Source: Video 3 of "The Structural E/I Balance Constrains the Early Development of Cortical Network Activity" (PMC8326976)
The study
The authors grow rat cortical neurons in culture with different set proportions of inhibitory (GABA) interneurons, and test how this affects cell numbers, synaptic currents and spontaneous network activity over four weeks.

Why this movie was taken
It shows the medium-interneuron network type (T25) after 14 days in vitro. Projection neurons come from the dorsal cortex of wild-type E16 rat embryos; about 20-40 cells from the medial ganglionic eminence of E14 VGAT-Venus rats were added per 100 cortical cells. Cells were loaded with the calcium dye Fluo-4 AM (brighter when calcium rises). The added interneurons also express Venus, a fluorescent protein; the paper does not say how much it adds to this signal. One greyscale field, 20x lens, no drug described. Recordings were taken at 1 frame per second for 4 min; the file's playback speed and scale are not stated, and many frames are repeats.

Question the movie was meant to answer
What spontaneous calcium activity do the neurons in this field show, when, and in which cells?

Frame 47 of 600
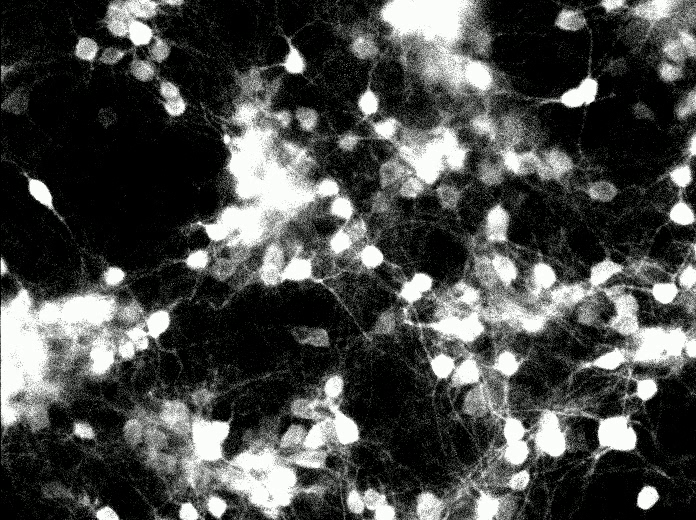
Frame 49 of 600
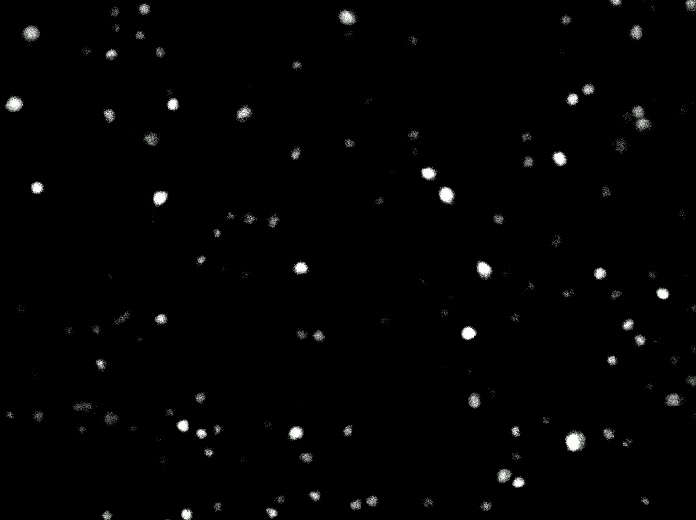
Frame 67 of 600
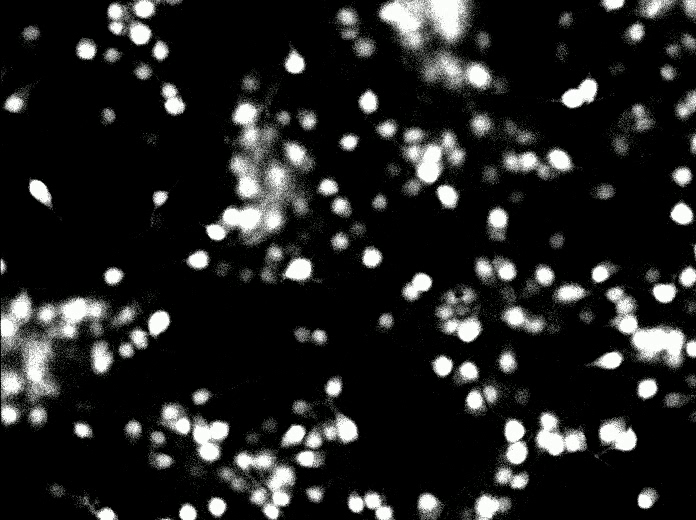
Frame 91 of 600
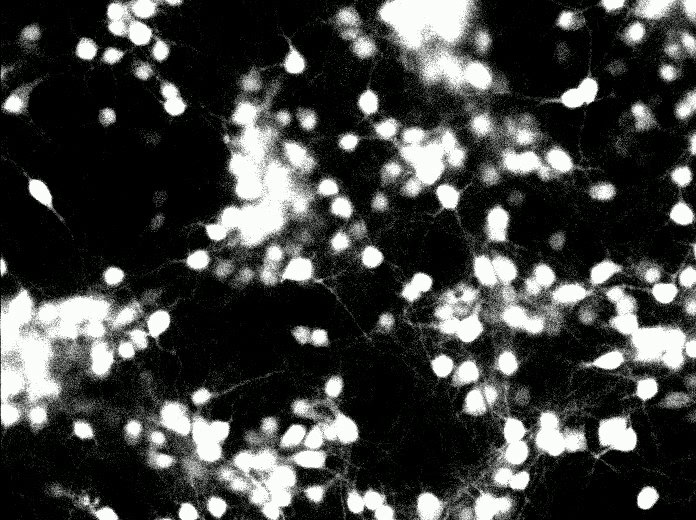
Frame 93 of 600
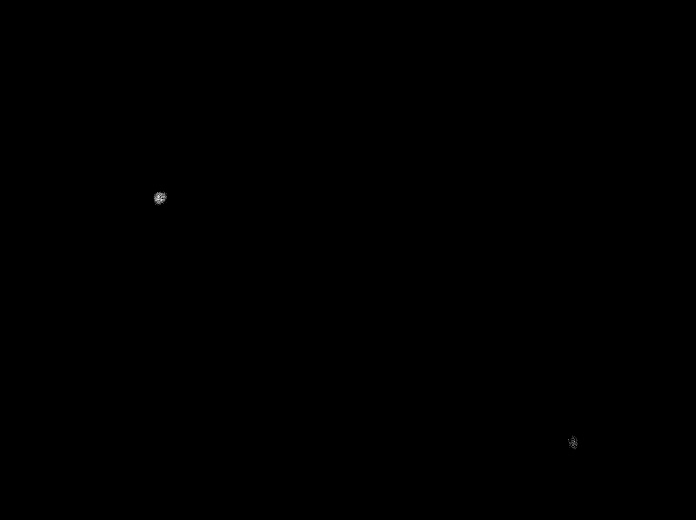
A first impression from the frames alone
The form of calcium in a reference pair of somata may order the burst images by phase, and the lone neuron's rise follows that order. Seen: the pair is a broad grey polygon at 47, partly polygon and partly disc at 123, and two clean discs at 91, 271, 439, 67 and 157. In roughly that order the lone neuron goes from absent (47) to trace (123), weak or moderate (91, 271), clearer (439) and strong (67, 157). Inference: a broad form marks calcium in outer cytoplasm, and a disc marks later filling of the nucleus and deep soma. If so, 1 Hz sampling of repeated bursts acts as a stroboscope, and the lone neuron has a reproducible subsecond lag. Soma form is a phase marker separate from the neurite mesh, and it places 47 earlier than 123 although the mesh at 123 is at least as rich. Burst size could also affect both readings.

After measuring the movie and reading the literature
Cell shape times bursts; one neuron starts late
In a one-frame-per-second movie, whether cells light up at the rim or in the centre shows how early each burst was caught, and by that clock one isolated neuron appears to start after most of its neighbours, probably by less than a second.

What cannot be tested comes first: there is no fast recording, no nuclear marker, and no record of which cells are interneurons. Several counts also go against a wide claim, so it is kept to this field and mainly one cell.

When a network bursts, calcium rises first in fine processes and the outer soma, and reaches the centre later. A camera taking one image per second catches each burst at an arbitrary moment. The first reader guessed that soma form reveals that moment and that a lone neuron lags.

This movie shows only rises since the previous image, which gives an independent check. If frame 47 was caught early, centres should still be filling one second later. At 49, 53 of 135 isolated cells brighten as compact cores. Cells share one burst order by rim-to-centre ratio: W=0.91 in nine unsaturated cells, 0.77 in 135. Against this, hollow cells did not fill significantly more often than others (21 of 34 against 14 of 33, p=0.14), and hollow counts over ten bursts give only rho 0.51, p=0.13.

The lone neuron is dark at 47 and bright at 49, faint at 123 and bright at 127. Its later rise exceeds its first in 4 of 10 bursts, the four with the broadest form. Its first rise follows form rank (rho -0.92; -0.82 given brightness; -0.71 without 47 and 123), p=0.042 after correcting for 52 cells. At 49 it covers about 90% of its full area, against 42-45% in other rising cells, though 1 of 8 or 2 of 11 match it. A late start is therefore more likely than late filling alone, but brief inhibition or a hidden slow start remain open.

The clock repeats by count in 2 of 5 other movies: Video 5 (rho 0.85) and Video 2 (0.74). Video 1 agrees in only four bursts, Video 4 fails (-0.06) and Video 6 shows nothing. A neuron silent early and whole later is found in 0 of 5.

The source paper plots the second-frame counts (about 36 cells here; also) without explaining them in the text found. Nuclear lag is known: flux peaks at 0.6 s against 0.2 s outside, with no envelope barrier measured. Burst recruitment patterns are known. What is left is reading sub-second burst order from soma form at 1 Hz, one probable late neuron, and a caution that filling may be counted as activity.

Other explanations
1. Burst size sets both form and the lone rise. For: form vs brightness rho 0.81; late share given brightness only 0.38. Against: bursts 47, 91 and 271 have similar brightness (73, 64, 71) but different form and lone rise; partial -0.82. Brightness in a difference image itself depends on phase, so the control is imperfect. 0.10.

2. Inhibition holds the lone neuron down in early burst time and it is then released. Would itself produce a lag; cannot be separated at 1 Hz without a blocker. For: T25 culture. No test available. 0.15, as the cause rather than the absence of a lag.

3. It starts with the others but below the black level until its centre fills. For: hard black level; dim traces at 91 and 123; only a disc at 94, 127 and 274. Against: 88-91% of full area at 49, against 42-45% median in others, though 1 of 8 and 2 of 11 match it. 0.15.

4. Post-hoc choice among many cells. Corrected p=0.042 in 52 cells; 2 of 52 have rho at or below -0.5. 0.05.

5. Saturation, compression or focus. Unsaturated cells give the strongest agreement; the 49 and 127 rises are new signal. Small after-signals at 67 and 344 (50-55) may be compression ghosts. 0.02.

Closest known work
Nearest: PMC9795003 (opened). Cultured rat hippocampal neurons, Fura-2, 30 Hz: evoked calcium rises in dendrites, then sub-membrane, centre, nucleus last, flux peaking at 0.2 s outside and 0.6 s in the nucleus. Same: outer-to-inner order, plausible delay. Left as new: using form as a burst clock in spontaneous 1 Hz recordings, and one late neuron read by it.
PMC1950097 (opened): Fluo-4 uncaging, no measurable delay at the nuclear envelope. This goes against an envelope barrier; any lag here would be spread through the soma.
PMC6554329 (opened): cortical cultures on 1024 electrodes, bursts start at local zones and recruit in specific patterns. Differs: electrodes, no soma form.
PMC3704672 (abstract only): leader neurons fire consistently early; the opposite case.
Four searches for sub-frame timing, late recruitment, activation order and nuclear kinetics returned no match.

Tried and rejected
Late neurons in other movies: rejected. Under a strict rule (dark rim in both early bursts, late in both) 0 cells qualify in Videos 1, 2, 4, 5, 6. In Video 5, 9 of 357 peaks have most rim rise late in both early bursts (0.6 expected), but all already show some signal, and bright cores may spill into the rim. Late shares repeat between two bursts in Videos 1, 2, 4, 5 (rho 0.52-0.92, partial on brightness 0.65-0.86) but not 6 (0.04); this can be stable filling speed as well as onset.

Dim-at-47 means late: rejected; 3 of 5 such cells show no later rise in any other burst. The cell at x 572, y 442 is a bright soma in a clump whose core fills late, so no onset claim. Median form fails as a general marker. First-guess pair coordinates missed the cells, so the pair is judged by eye. Frames 161 and 348 were first used wrongly as next acquisitions; corrected to 160 and 347. No lag in milliseconds: exposure and phase unknown.

